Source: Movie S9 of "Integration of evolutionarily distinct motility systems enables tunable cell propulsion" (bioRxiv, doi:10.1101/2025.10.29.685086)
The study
The authors track single M. xanthus cells to ask how two motors, focal-adhesion-based gliding (A) and type IV pili-driven twitching (S), are used within individual cells.

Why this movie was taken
It compares cells with one or both systems in a chitosan-coated microfluidic chamber with 0.9 mM CaCl₂. Panel A (left): A⁺S⁻ (ΔpilA ΔfrzE, no pilin). Panel B (middle): A⁻S⁺ (ΔaglQ ΔfrzE, gliding motor inactive). Panel C (right): A⁺S⁺ (ΔfrzE). All lack FrzE, which is needed for directional reversals. The panels show full-field tracking output on black, derived from phase-contrast imaging, not fluorescence. Lines are the paths of each cell's leading pole, lagging pole and centre, color-coded by time; the color key is not given. The rod shapes are the cells; the meaning of their individual colors is not stated. Tracked every 1 s, shown at 50 frames per second (about 50× real time); the matching figure covers 597 s. No scale bar or clock is visible.

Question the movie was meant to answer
How do the paths of the two poles and the centre compare between cells with A only, S only or both systems?

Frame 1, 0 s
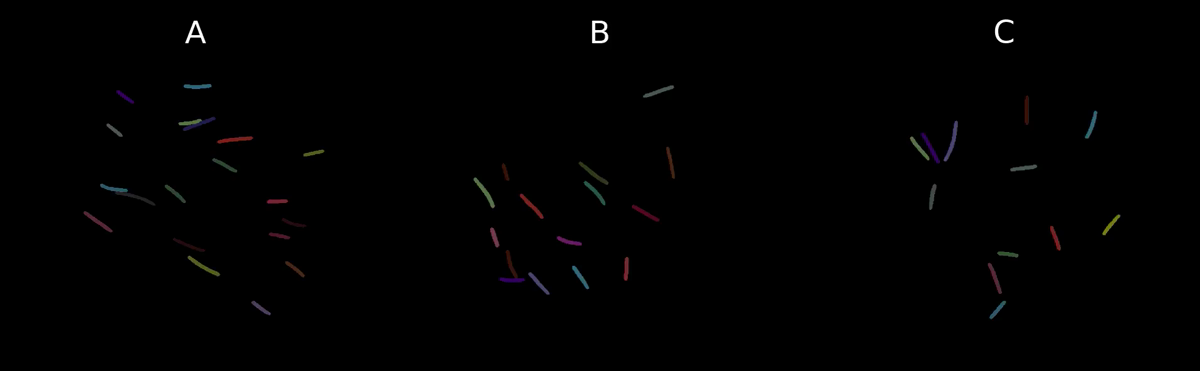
Myxococcus xanthus is a long, flexible, rod-shaped bacterium that crawls over surfaces with two motors. In A-motility, as known from other work, Agl–Glt complexes assemble at the leading pole, grip the substrate as focal adhesions and drive the cell forward as they stay fixed while the body slides past, so thrust is spread along its flank. In S-motility, type IV pili extend from the leading pole, attach and retract, pulling the cell from its front end. Normally the Frz pathway triggers periodic swaps of leading and lagging poles; without FrzE, cells should largely keep one polarity, so each pole can be followed as a persistent front or rear.

The experiment asks how push sites and pull sites shape movement: whether the lagging pole and centre retrace the leading pole's path, or swing away from it, in A⁺S⁻, A⁻S⁺ and A⁺S⁺ cells.

At the start, all three strains lie flat as mostly separate, straight or gently bowed rods pointing in varied directions; a few A⁺S⁻ cells touch or overlap, and three A⁺S⁺ cells sit close together. No paths have accumulated, so neither the front pole nor any motor's activity can yet be read; shape alone does not separate the strains.

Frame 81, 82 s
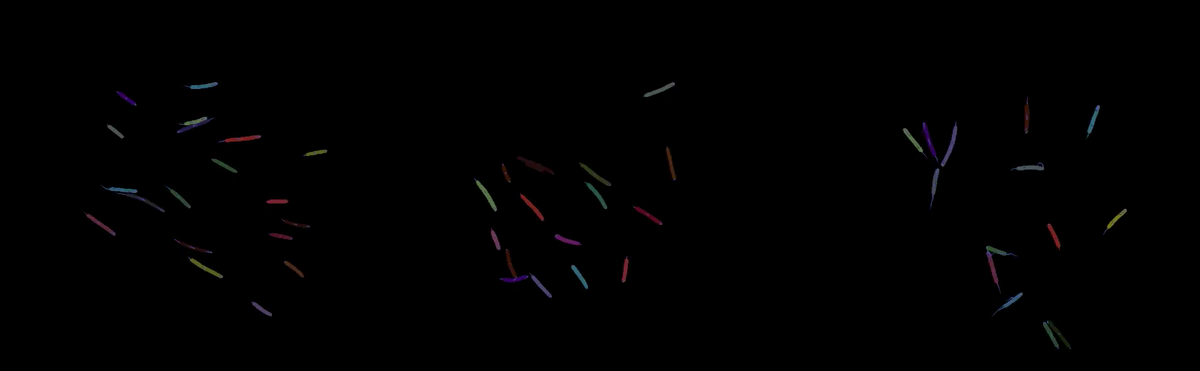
Fronts and rears can now be read in the faster cells, because each leaves a path behind its lagging pole. The quickest A⁺S⁻ cells slide along their long axis by about a quarter of a body length, others hardly move, and their thin tails lie nearly in line with the body. This fits thrust spread along the flank, with the rear following the front. Most A⁻S⁺ cells shift by only about a tenth of a length, much like the slower A⁺S⁻ cells, so either motor alone drives slow movement here.

The A⁺S⁺ cells outpace both: a typical cell advances about a third of its length, and two cover roughly two-thirds or more. Some fronts stray sideways: one cell's front end bends, then swings back, leaving a hooked path beside the body. A pilus pull on the pole could do this, but so could loose front adhesion. Two other A⁺S⁺ cells advance into contact by about 41 s, after which one pivots, so contact may be turning it.

A few newly tracked cells have appeared.

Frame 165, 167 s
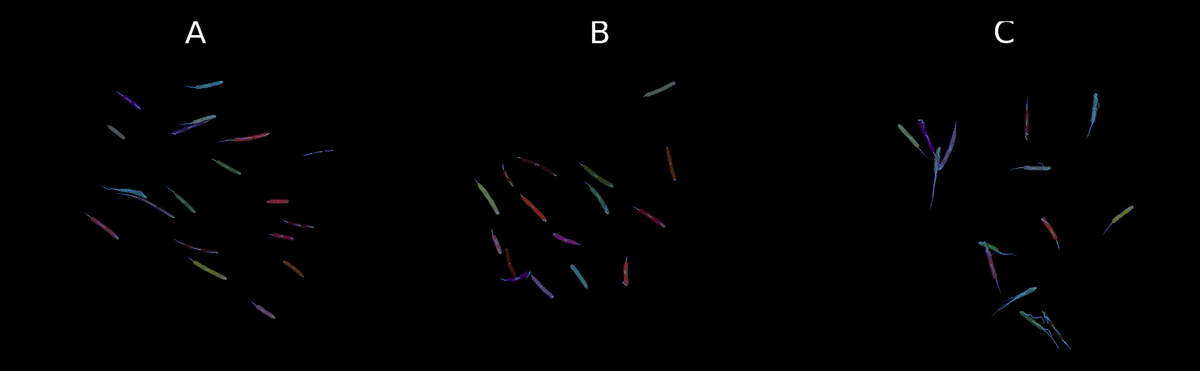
The A⁺S⁺ cells now separate steering from advance most clearly, because their fronts can swing while the rear barely shifts sideways. In the adjacent, nearly parallel pair, one cell's front swings outward between about 96 and 139 s, leaving a jagged path across the gap, while its rear follows with a much straighter tail. Pilus retraction pulling the front off-axis, with body adhesions resisting, would probably do this; loose front adhesion or a push from the neighbour could too. Other A⁺S⁺ cells mainly slide: one moves nearly a full body length and slips between two neighbours, and the earlier hooked-front cell is straight again and creeping forward.

The A⁺S⁻ cells keep sliding along their axes and most tails still line up with the body. From about 130 s one front bends toward the neighbour beside it, so pili are not required for turning; contact or the neighbour's slime could guide it. Most A⁻S⁺ cells gain only about a tenth of a length, but one front jogs sideways between about 142 and 167 s while the rest of the rod hardly shifts, so a front can swing without a gliding motor.

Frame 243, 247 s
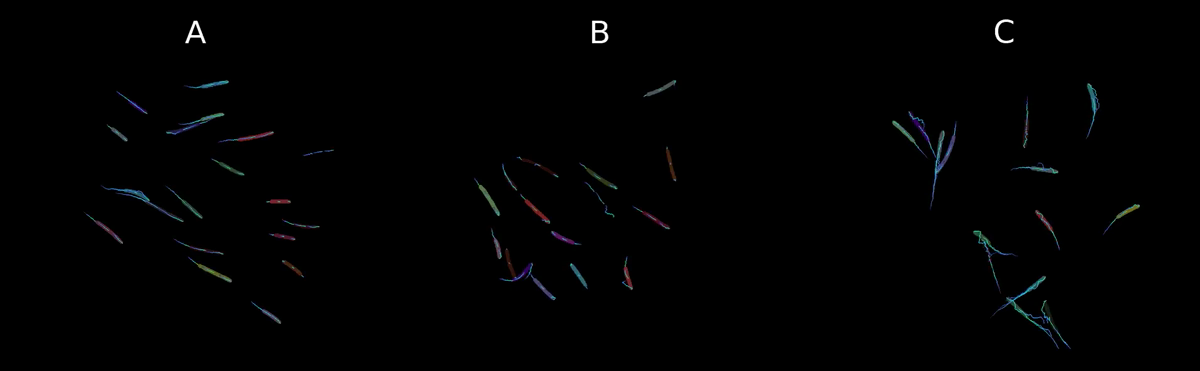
The A⁺S⁺ cells keep combining steady advance with front-end steering. One cell in the upper cluster moves on while its leading pole draws a scalloped path, and its rear leaves a smoother tail. Another, near a neighbour's front, swings its front to one side by about 194–207 s, then bends it back by 247 s. Successive pilus pulls in different directions, with adhesions holding the rest of the body on course, would probably do this, although contact could contribute.

More S⁺ fronts now swing without gliding. Among the A⁻S⁺ cells, one draws a sharp sideways hook at an end between about 194 and 220 s and another's end zigzags with little net travel, which strengthens the case for pili as the source of steering. The hooked cell's rod and one A⁺S⁺ rod each blink out, return and are lost again by 247 s while their paths stay put, so these are tracking gaps rather than detachment.

The A⁺S⁻ cells creep on slowly, with mostly smooth paths. The one that bent its front has reached its neighbour's old track by about 193 s and stays lined up with it, as trail-following or alignment by contact would do.

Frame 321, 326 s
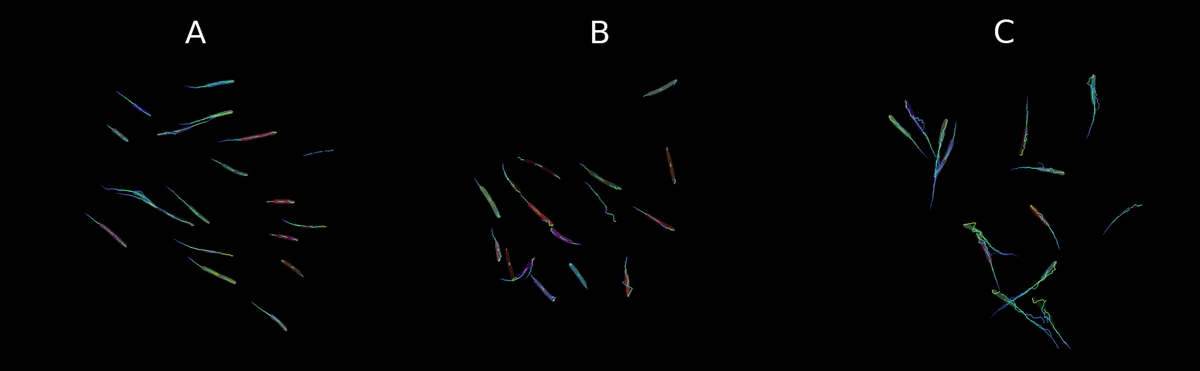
The A⁺S⁺ cells now steer with their leading poles while the rest of the body gives up little of its course. In the lower group, one front swings well to one side between about 286 and 326 s, and another steps sideways from about 285 to 313 s before starting to turn forward. A third, gliding steadily until about 300 s, turns its front off-axis as it moves on. In each, the centre and rear shift far less sideways. Pili attaching and retracting in successive directions, with adhesions anchoring the body behind, would probably produce this.

The A⁺S⁻ cells creep along smooth paths, typically by about a fifth of a length, with their rears in line. Most A⁻S⁺ cells gain about a tenth, and one end keeps zigzagging.

The A⁺S⁺ rod missing at 247 s is back by 260 s and the hooked A⁻S⁺ rod returns by about 285 s, both on their existing paths, as expected for tracking gaps. Another A⁺S⁺ rod disappears for good at about 285 s with its front at the limit of the tracked field, so it has probably moved out of view.

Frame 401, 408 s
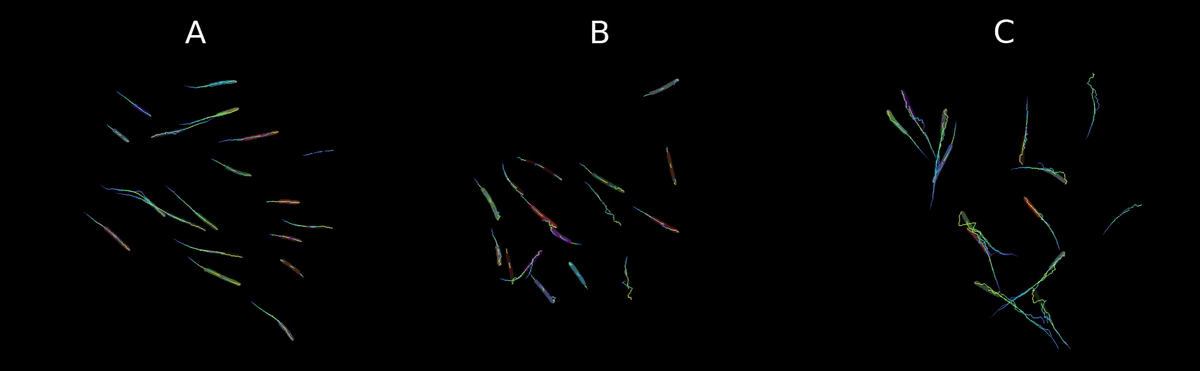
The A⁺S⁺ leading poles behave like flexible heads that swing out and return while the body holds its course. In the lower group, the front that had swung well to one side starts back at about 367 s and bends the other way by 408 s, drawing an open loop while the body behind barely shifts. Another cell's front steps sideways between about 339 and 367 s, then largely keeps its new heading. Pili engaging in a new direction, or a stretched front springing back after release, could explain the return, with adhesions probably holding the body behind.

Steering does not stop advance: the cell crossing the lower group gains more than half a body length, and others creep on with only small wiggles.

Both single-motor strains move slowly, by about a tenth of a length. Most A⁺S⁻ rears still follow their fronts, but the cell that bent toward its neighbour has a body that now cuts inside its front's turn, so corner-cutting can occur without pili. One A⁺S⁺ cell is lost at about 350 s with its front at the limit of the field, probably leaving view, while two A⁻S⁺ rods are missing at 408 s with their paths unchanged.

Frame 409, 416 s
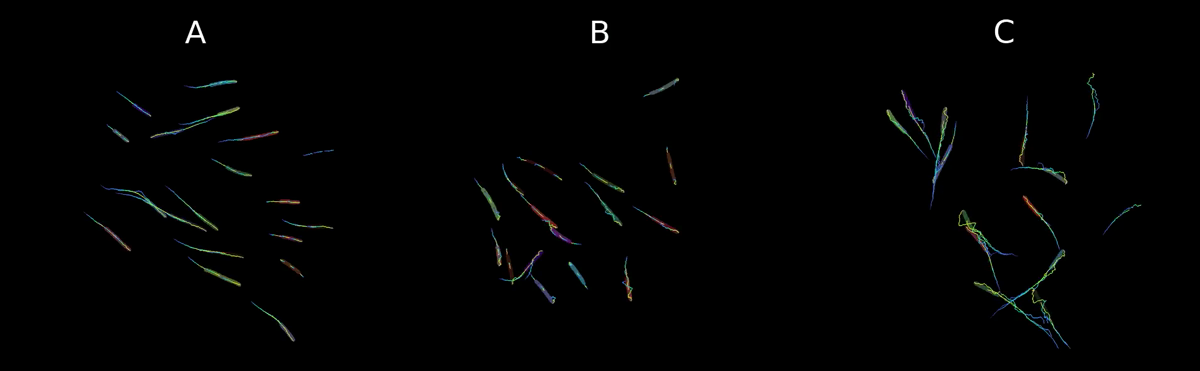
Two A⁻S⁺ cells come back into view by 411 s, and their bodies show how pulling from one pole moves a rod. Each cell lies almost straight across the hooks its front drew earlier, so the body has cut across those swings rather than retraced them. The fronts probably swung as pili pulled in different directions, and the body was then drawn forward along the net heading. Both rods reappear at the ends of their existing paths, so these were tracking gaps rather than detachment.

Both cells also have clear tails behind their rears and have moved most of a body length since the start: without gliding, pilus pulls seem to add up to real advance.

Otherwise these eight seconds bring almost no change. The A⁺S⁻ cells creep on at most slightly with their rears in line, and the A⁺S⁺ fronts hold their bends with only small shifts, so large swings are occasional rather than continuous.

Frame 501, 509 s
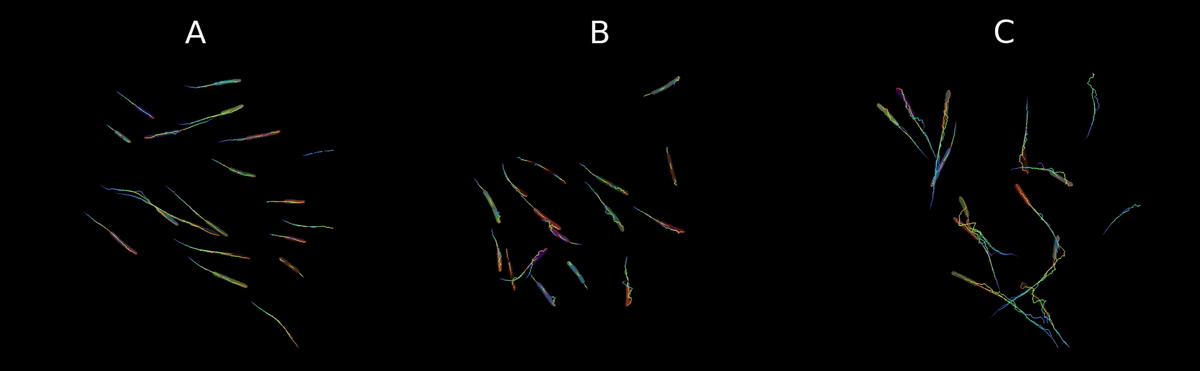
The A⁺S⁺ cells now turn front-end swings into changes of course for more of the body. The cell that drew the open loop holds its new heading and advances more than half a body length, and its body lies beside the loop, so it cuts across the swing instead of retracing it. In the cell that crossed the lower group, the front swings back toward the other side between about 416 and 427 s and lands on the start of another cell's old track. Its rod then lies across the corner of its own path and advances close alongside that track. Probably pili pull the front onto a new line and adhesions reassembling behind it then push along that line; deposited slime, which other cells may follow [PMC4880591], could supply the line, and elastic straightening could help.

Swings remain brief. Another front creeps across an old path from about 431 s, then steps sideways at about 470–488 s just beyond it, again perhaps responding to slime, while another cell glides smoothly.

The two single-motor strains gain similar ground, about a fifth to a quarter of a length: A⁺S⁻ cells slide with rears in line, and A⁻S⁺ cells creep with small wiggles at their ends.

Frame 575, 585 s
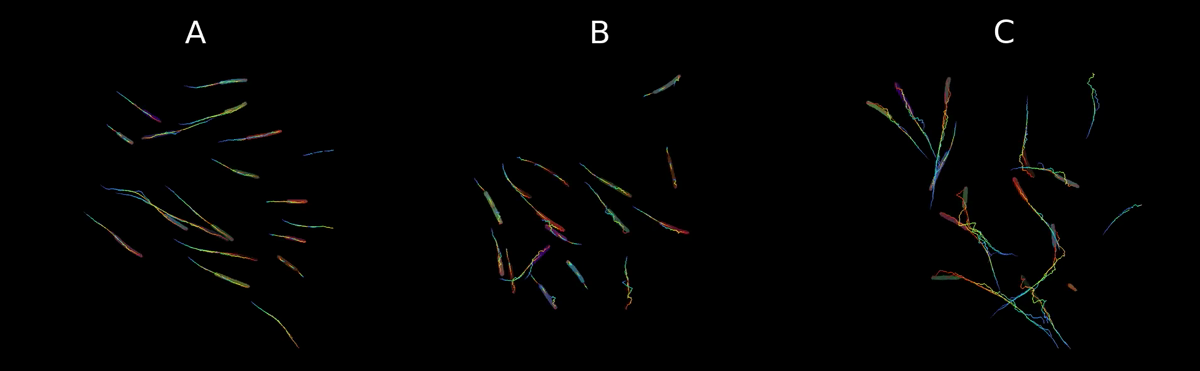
The A⁺S⁺ cells show again that one cell can switch between steady gliding and abrupt steering. One slides nearly straight until about 557 s, then its front swings sideways by 573 s. The whole rod now lies at an angle beside its front's recent path, with its rear still near the track. Pilus retraction probably pulled the front over while body adhesions loosened, although release of a strained adhesion could also let the rod pivot.

The cell that drew the open loop hooks its front to one side by about 535 s, then brings it back across by 559 s. Its body advances straight past the hook, again cutting across the front's excursion. Its neighbour meanwhile glides ahead almost without swinging, so steering remains intermittent.

Both single-motor strains creep by about a tenth of a length, while a typical A⁺S⁺ cell gains about a third. One A⁻S⁺ rod disappears by about 550 s away from the other cells while its path remains, so loss of tracking or detachment is possible. A short A⁺S⁺ rod, visible intermittently from about 554 s, slides along its axis by roughly its own length in half a minute, too briefly to say which motor moves it.

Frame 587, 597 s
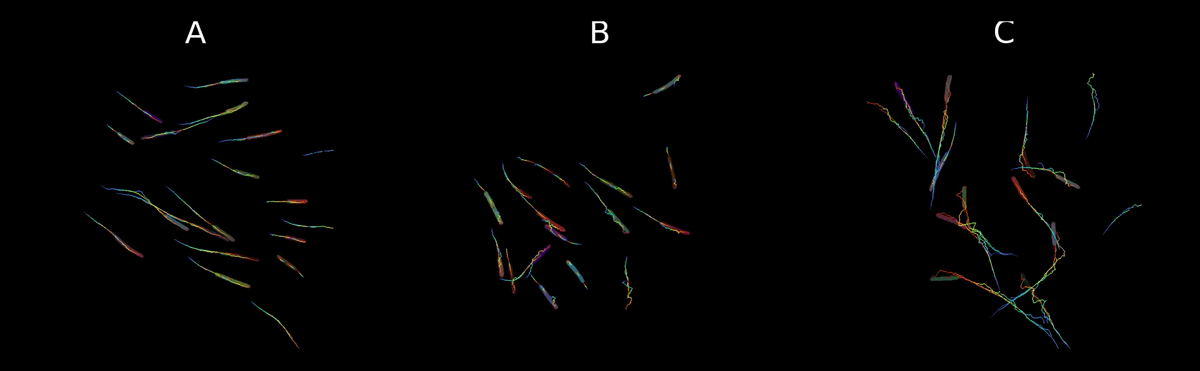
The cells barely move in these last 12 seconds, so the accumulated paths now carry the answer. One A⁺S⁺ cell in the lower group edges its front forward by about a tenth of a body length, and its front half comes to lie slightly beside the front's latest track. Another A⁺S⁺ rod vanishes by 587 s just as its front reaches the limit of the tracked field, so it has probably left view.

Over the whole movie, A⁺S⁻ rears largely retrace their fronts along smooth curves, as expected if adhesions push along the flank; one cell that bent beside a neighbour is an exception. S⁺ fronts often leave zigzags and hooks that the body cuts across, as expected if pili pull from the pole. A⁺S⁺ cells combine long smooth runs with the largest front swings, so gliding probably supplies steady advance and pili much of the steering. They also go farthest, typically more than two body lengths, against about one for cells with either motor alone. Several A⁻S⁺ tails now exceed a body length, so slow pulls add up.

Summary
*M. xanthus* moves with gliding machinery that pushes along the body and type IV pili that pull from the leading pole. Without FrzE, most cells keep one heading.

By 82 s, A⁺S⁻ cells slide along their long axes with rears following fronts; through 597 s they lay down mostly smooth, sometimes curved, tracks. A⁻S⁺ cells advance nearly as far, and a few show hooks or zigzags at one end between 142 and 247 s. When two rods reappear by 411 s, they lie across their fronts' earlier swings, so the body cuts corners.

A⁺S⁺ cells combine both behaviors and travel farthest. One front draws a jagged path at about 96–139 s; another swings out by 326 s and returns by 408 s, leaving an open loop. By 509 s its body has advanced past that loop. The cell with the jagged path later glides nearly straight until about 557 s, then its front swings by 573 s. Gliding probably provides steady advance and body anchoring, while pilus pulls steer the front. The movie does not show adhesions or pili directly.

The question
The movie answers this partly: clearly for the poles, less so for the centre. In A⁺S⁻ cells, the leading-pole, centre and lagging-pole paths nearly coincide along smooth curves (167–597 s), except in one cell that bends beside a neighbour and whose body cuts inside the turn by 408 s. In A⁻S⁺ cells, fronts often zigzag or hook while the body cuts across (408–509 s), although some slow cells leave fairly straight paths. In A⁺S⁺ cells, the paths nearly coincide during smooth runs, then separate as the front swings widely and the rear moves more smoothly (408, 509 and 597 s). Centre paths often overlap the others at this resolution, without a key. Over about ten minutes a typical cell moves roughly one body length with either motor alone and more than two with both. These distances are rough, because cells drop out of tracking or leave the field, and swing frequency cannot be compared fairly.

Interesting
1. A⁺S⁺ steering is intermittent: long smooth runs are interrupted by abrupt swings, as near 557–573 s. Motor dominance may alternate, or pili may pull continuously but move the front only when nearby adhesions release. I am confident in the pattern, not the cause. Imaging labeled pili and AglZ adhesions together could test this.

2. Most A⁺S⁻ and A⁻S⁺ cells head toward the same side of their panels, with a few exceptions in each, while A⁺S⁺ headings vary more. In companion movies of the same strains at other calcium levels, cells in other fields head different ways, and A⁻S⁺ cells at 0–0.4 mM stay put, so one drift shared by every field is unlikely. Flow in a given chamber, shared loading orientation or chance remains possible. My confidence in a real bias is low; repeating with rotated chambers and tracer beads would test flow.

3. Turns sometimes coincide with another cell's old path. One A⁺S⁺ front swings onto such a path at about 416–427 s and then advances beside it; another steps sideways at about 470–488 s just after crossing one; and one A⁺S⁻ front bends to meet its neighbour's track by about 193 s. Deposited slime might change pilus attachment or adhesion. With three events, and contact possible in the last, confidence is low. Staining slime and comparing turns at real and randomly placed path crossings would test it.

